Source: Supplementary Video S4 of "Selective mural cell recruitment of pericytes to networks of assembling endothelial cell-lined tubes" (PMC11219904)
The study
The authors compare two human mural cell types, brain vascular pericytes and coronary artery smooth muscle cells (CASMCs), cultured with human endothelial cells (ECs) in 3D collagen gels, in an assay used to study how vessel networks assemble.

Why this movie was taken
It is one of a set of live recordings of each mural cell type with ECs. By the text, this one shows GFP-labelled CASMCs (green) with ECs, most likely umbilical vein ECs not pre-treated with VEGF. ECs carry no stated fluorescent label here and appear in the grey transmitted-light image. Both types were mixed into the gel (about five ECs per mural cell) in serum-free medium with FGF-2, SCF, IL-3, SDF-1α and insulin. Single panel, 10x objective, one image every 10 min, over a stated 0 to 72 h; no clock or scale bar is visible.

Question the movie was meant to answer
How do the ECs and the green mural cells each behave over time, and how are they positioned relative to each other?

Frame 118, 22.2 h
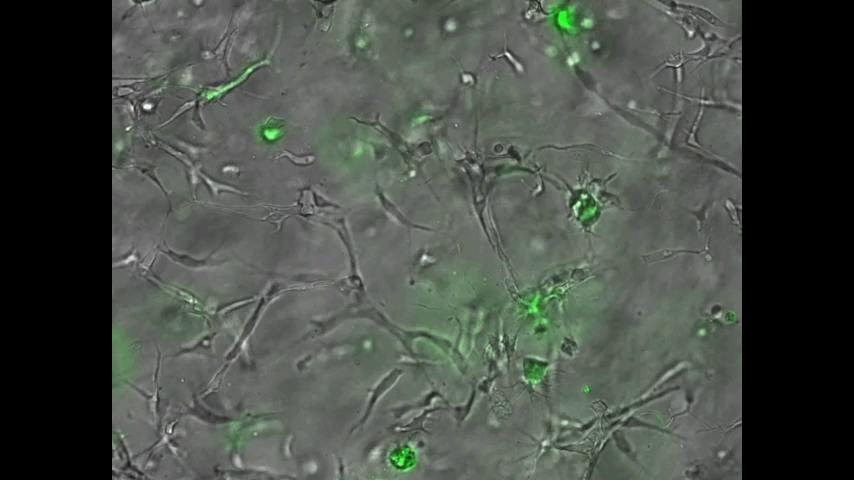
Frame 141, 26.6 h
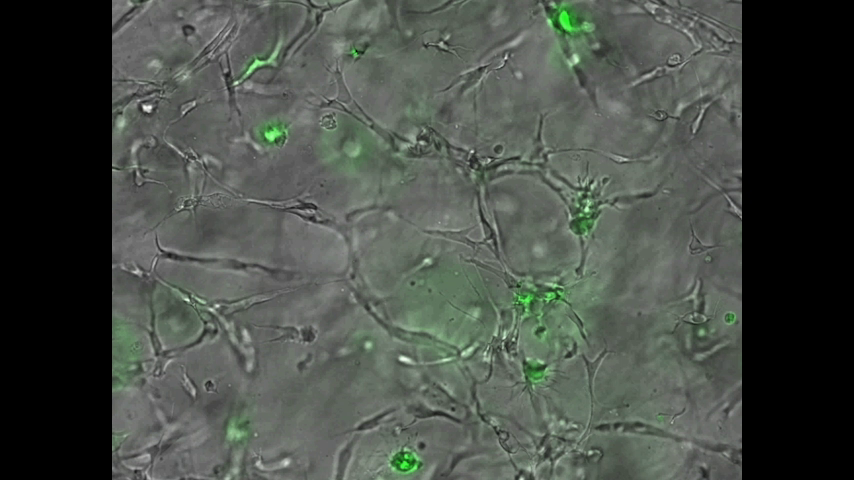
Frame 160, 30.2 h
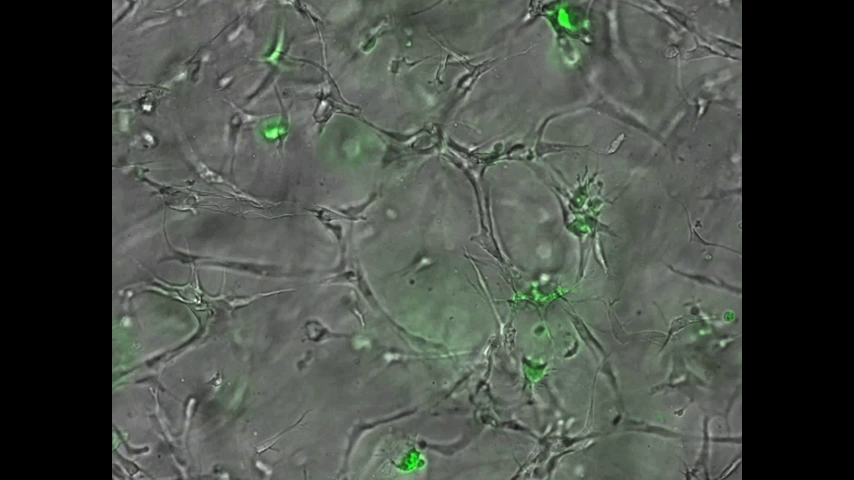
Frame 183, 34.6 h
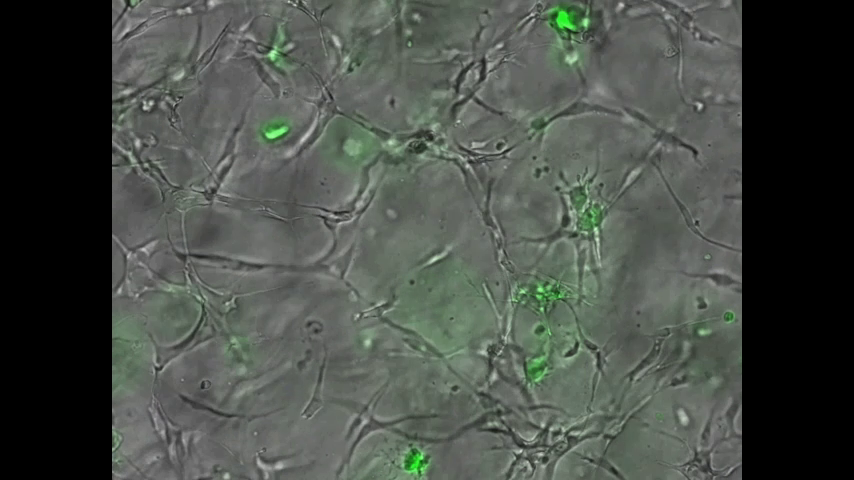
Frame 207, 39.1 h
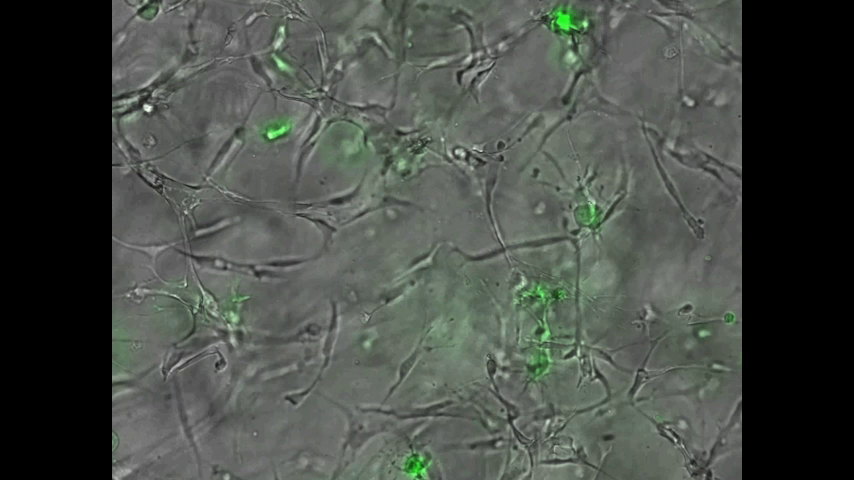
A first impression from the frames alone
The spikes carry no clear GFP and outlast the rounding of the GFP body, so they may be left-behind structures or belong to another cell. Seen: at 22-29 h the cell has a crown of thick dark spikes with little or no GFP. At about 30 h its GFP splits into several lobes, then two at 34.6 h, then one smooth sphere by about 39 h. Stubs of the fringe stay above the sphere in nearly the same place through 49 h and, reduced, to 72 h. At 45-46 h a GFP-negative process from the overhead EC strand reaches this fringe. Inference: the fringe could be retraction fibres and membrane left in collagen, fibres stiffened by earlier pulling, or protrusions of an unlabelled EC wrapped around the CASMC. The last reading would change which cell engages the matrix. Thin CASMC spikes could also fall below GFP detection.

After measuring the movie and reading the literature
Spikes outlast a cell's rounding; owner unresolved
Dark spikes around one rounded smooth muscle cell stay fixed in the gel for about nine hours after its green body withdraws, but two neighbouring smooth muscle cells grow similar uncoloured spikes without another cell docking there, so the spikes are most simply its own.

The question is who owns the dark spikes on one rounded, GFP-labelled coronary smooth muscle cell (CASMC). The tests that would settle it, membrane labels for both cell types in 3D, collagen reflection and a viability dye, are not available. The one control that was possible speaks for the CASMC itself.

The description holds in part. The crown is present by 13-14 h rather than 22 h. The green body lobes near 29-30 h and is a sphere by about 39 h, its upper edge withdrawing 11 pixels between 37.8 and 39.1 h. A fringe patch from 42.6 h stays within one pixel to 47.7 h with r about 0.73, near the 95th percentile for other patches; by 55 h it is no longer distinctive. Earlier patches match less well, so neither continuity from 22 h nor persistence to 72 h is shown.

The reported lack of GFP proves nothing. Spikes measured -0.6 to +1.1 above local background, but a certain GFP process measured only +0.6 to +2.0. At 10x and with compressed colour, CASMC spikes can look grey.

A striking sequence occurs earlier. Between 7 and 12.7 h an unlabelled cell touches the top of this CASMC, lets go behind and contracts onto it; its green is below its surroundings while it is measurable. It then merges with the outline, and spikes stand at that place. This is one event on one cell.

I therefore followed three other CASMCs in the movie at close intervals. Two, in focus, also grow radial crowns without visible green. At one, no cell is seen docked on the spiky side; at the other a cell passes above but spikes also radiate elsewhere. The third, out of focus, is touched without a comparable crown. Docking thus accompanies the crown in one of three in-focus cases, and is not needed for it. Small spikes on the present cell also preceded docking. Its spikes do look thicker than the controls', so a contribution from the docked cell is not excluded.

My reading is that these are mainly CASMC protrusions, left for some hours as retraction fibres (0.6); a substantial unlabelled-cell contribution is 0.25, collagen fibres alone 0.1. Mechanism, membrane identity and viability are untested. In Videos 2, 3, 7 and 8, sampled sparsely, no docking-then-crown case was found; left-behind dots appear in Video 8.

The paper reports only poor CASMC recruitment. Its Figs 4D and 6D show star-shaped CASMCs, with GFP-positive arms in 4D. Retraction fibres that remain after a cell withdraws are known; only the setting is new.

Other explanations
A. Unlabelled cell, probably an EC, contributed a substantial part of the fringe: about 0.25. For: docking, contraction and spikes at one place. Against: 2 of 3 crowns followed have no docking that accounts for them; late spikes are slightly green-positive; the docker cannot be followed after frame 74, and its identity as an EC is inferred (a GFP-low CASMC is possible).
B. Collagen fibres aligned by pulling, without membrane: about 0.1. For: stubs are immobile and spikes radial. Against: beaded tips. No reflection data.
C. Optical or compression effect: about 0.05. Against: single spikes tracked for hours.
Not exclusive: death of the CASMC. For: smooth, still sphere after 44 h. Against: GFP is kept to 72 h (summed 12,926 against 17,984 at 46.2 h). Untested.

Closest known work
Nearest known, opened at passages: PMC11473597 (migrasome review): tethers and about 2 µm vesicles stay behind on retraction fibres. Same: material left at fixed places after a cell withdraws. Different: migrating cells; here one CASMC rounding in a collagen gel. What is left as new is only this setting, and that the stubs are membrane is itself untested.
PMC11219904 (source, opened): same assay; reports poor CASMC recruitment, not spikes or docking.
PMC2688382 (opened at passages): EC-vascular SMC contact needed for networks, ECs lie on an SMC layer; contact between the two cell types is therefore known, but not on one rounded SMC in gel.
PMC5674152, PMC9950420: search listings only, not opened.

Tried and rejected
My first draft favoured an unlabelled-cell contribution at 0.55; the control in a check removed that.
Went against that reading: crowns without docking in 2 of 3 in-focus CASMCs; contact without a comparable crown in an out-of-focus CASMC; slightly positive late green in the spikes; pre-existing spikes; ridge count with a docking peak (15, 145, 58 at frames 40, 60, 75) but no lasting rise over frames 20-25 (56-58), so it does not measure spike onset.
Went against persistence: fringe r falls to 0.50-0.54 at frames 188-195 for the frame-170 patch, when a process crosses it, and to the ordinary range by 290; a frame-96 patch matches only 0.26-0.45 at 130-183, so the early and late fringe are not shown to be the same structures. Left stubs of the second CASMC matched weakly (r 0.23-0.68).
Green test: first version discarded, second marginal. Last panel of a check failed.

